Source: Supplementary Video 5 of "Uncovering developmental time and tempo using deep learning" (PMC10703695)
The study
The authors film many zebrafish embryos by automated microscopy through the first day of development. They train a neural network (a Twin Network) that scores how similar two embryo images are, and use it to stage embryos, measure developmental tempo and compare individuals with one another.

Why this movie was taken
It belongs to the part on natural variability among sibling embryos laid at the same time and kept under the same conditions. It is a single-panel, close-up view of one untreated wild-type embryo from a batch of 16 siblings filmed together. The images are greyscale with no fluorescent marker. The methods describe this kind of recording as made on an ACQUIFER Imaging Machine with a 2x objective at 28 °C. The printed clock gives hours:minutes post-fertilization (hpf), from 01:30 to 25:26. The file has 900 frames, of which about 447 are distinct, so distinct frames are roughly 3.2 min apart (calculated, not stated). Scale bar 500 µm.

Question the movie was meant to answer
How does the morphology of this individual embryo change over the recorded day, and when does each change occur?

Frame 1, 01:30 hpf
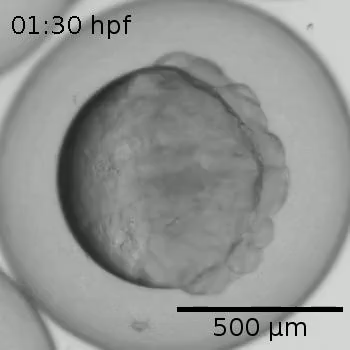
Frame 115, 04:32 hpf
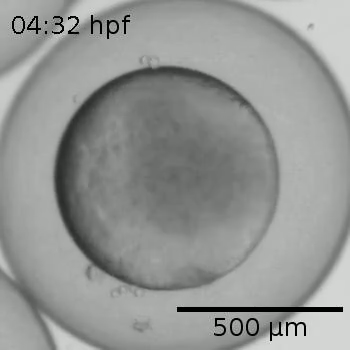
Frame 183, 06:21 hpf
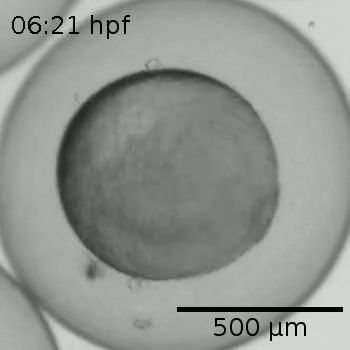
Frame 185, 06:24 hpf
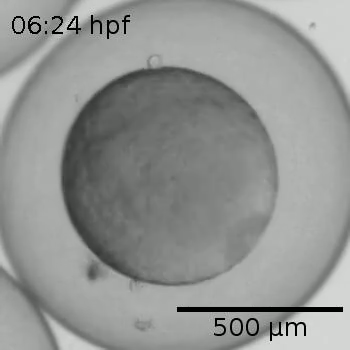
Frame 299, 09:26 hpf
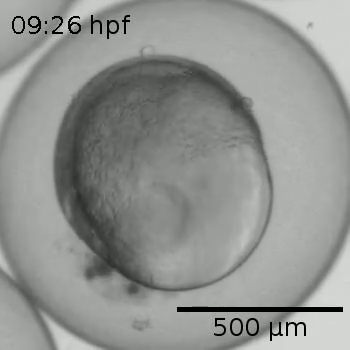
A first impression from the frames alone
Failed or regressing cleavage leaves a cell island beside a smooth, apparently undivided wedge. Seen: at 01:30 large rounded blastomeres form a thin row over nearly half the yolk. At 02:08 most bulges are not clearly smaller and several outlines look less distinct, with small loose round cells at the edges. At 02:53 and 03:31 a compact, fine-grained mound sits within a wider glassy cap that shows no cell borders. Established: normal cells halve in volume about every 15 min and by about 3 h form a cap that is cellular throughout. Inference: peripheral furrows stalled or regressed, leaving a syncytium around a cellular core. This resembles cellular island (maternal Aurora B) embryos, but here it is a sporadic event in a wild-type batch. Polyspermy, weak adhesion, egg over-ripeness or a mechanical insult could look alike. It is the earliest visible sign of failure, more than 7 h before death, and might be usable by an image-similarity network to predict loss.

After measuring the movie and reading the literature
One fish embryo loses visible outer cell borders
In 1 of 16 sibling zebrafish embryos the early cells form a thin, irregular row, the outlines of the outer cells fade between about 2 and 2.7 hours, and a small island of fine cells is left on a clear layer with no visible cell borders, more than seven hours before that embryo bursts.

What cannot be tested comes first: these movies carry no membrane or nuclear label, start at 01:30, and contain one affected embryo. They show a shape change, not its cause.

A zebrafish egg normally divides its cap of cytoplasm into ever smaller cells, so that by three hours a uniformly cellular dome sits on the yolk. By eye, 15 of 15 siblings and 4 of 4 embryos in Video 1 do that. The focal embryo, 1 of 16, does not.

At 01:30 it has a thin, widely spread row of loose round cells. Its cap protrudes 45 um against a sibling mean of 113 um, the lowest of sixteen; that depends on viewing angle, and later values fall within the sibling range. Between about 02:18 and 02:40 the last separate balls at the lower edge give way to a smooth layer. A finely divided mound remains, separated by a dark line from a clear strip on the yolk. At 03:06 the lower wedge has the texture of plain fluid (0.83; fluid 0.52-0.78), the mound 3.19, and one normal sibling's blastoderm 3.9-5.6. A clear-patch detector responds in this embryo and in none of 14 frames of that sibling, though it may include smooth yolk.

What the clear layer is remains inference. Undivided cytoplasm fits best: an island of cells on a syncytium describes embryos whose mothers carry cellular island, and dullahan embryos have an enlarged clear cytoplasmic region at 3.5 h, with a large fraction ventralised or lysed by a day. Against it, the lower wedge is paler than the embryo's own cells and the upper flank keeps some texture. The wedge is also darker than the surrounding fluid, so neither cytoplasm nor a fluid pocket under the mound is excluded. The first reader treated both flanks alike; only the lower one is truly clear.

The embryo then spreads partway over its yolk and splits near the constricted margin at about 10:18. One embryo cannot link the early defect with that rupture.

The paper calls this embryo atypical and reports its dissociation, but its legend says siblings look similar at first, and nothing read describes the cleavage defect. The example in Fig. 3c is probably another embryo.

The nearest paper opened already reports sporadic part-cellularised embryos from heterozygous cellular island mothers, and 0 of 369 from wild-type mothers. What is left as new is one continuous record, in a nominally wild-type clutch, of separate-looking cells losing their outlines. Whether membranes reopened is unknown. I rate it a new case of a known kind.

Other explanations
1. Fluid-filled space under a partly detached mound (0.25). For: lower wedge as textureless as fluid, paler than cells, bright line on its free edge, dark line under the mound. Against: 18-23 grey levels darker than perivitelline fluid, although fluid under a covering membrane could look like that.
2. Weak adhesion, with loose or dying cells and the rest gathering in a mound (0.12). For: loose round cells at both edges from 01:30, a small ball outside the cap later. Against: the lower cells are followed by a smooth layer, without matching free cells or a gap.
3. View or focus alone (0.03). Against: 15 of 15 siblings at many orientations lack it; it persists through all sampled frames for about an hour.
Remaining 0.05: none of these. Polyspermy, haploidy, aged egg, handling injury or a maternal mutation are possible upstream causes, all untested.

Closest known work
NEAREST OPENED: PMC2686166 (text), maternal cellular island / Aurora B mutants. Same: an island of cells on an expanded syncytium, graded C1-C4 at the 1,000-cell stage; partial cases appear in part of the clutch from heterozygous mothers (2-44% of embryos affected in total). Different: furrows fail to form distally from the first cycle, whereas large separate-looking cells are present here at 01:30 and then lose outlines. Clutches of wild-type mothers there had 0 of 369 affected.
PMC7179931 (passages): dullahan embryos frequently have an enlarged cytoplasmic domain below the blastoderm at 3.5 hpf; by 24 hpf a large fraction are ventralised or lysed. Different: maternal mutants; no loss of outlines in the passages read.
PMC3630083 (motley / Birc5b): abstract only.
LEFT AS NEW: one continuous record, in a nominally wild-type clutch, of outlines fading before an island-and-clear-layer profile appears.

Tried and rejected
Silhouette aspect ratio, axes and area do not separate the focal embryo from its 15 siblings, and protrusion does so only at 01:30. Contour-bump counts failed on segmentation. The texture and clear-patch tests were not extended to the other 14 siblings. Six further searches on spontaneous cleavage failure, blastomere fusion, egg quality and partial syncytium gave no closer wild-type case; they match open-access titles and abstracts only. Prediction of lysis cannot be tested with one embryo.

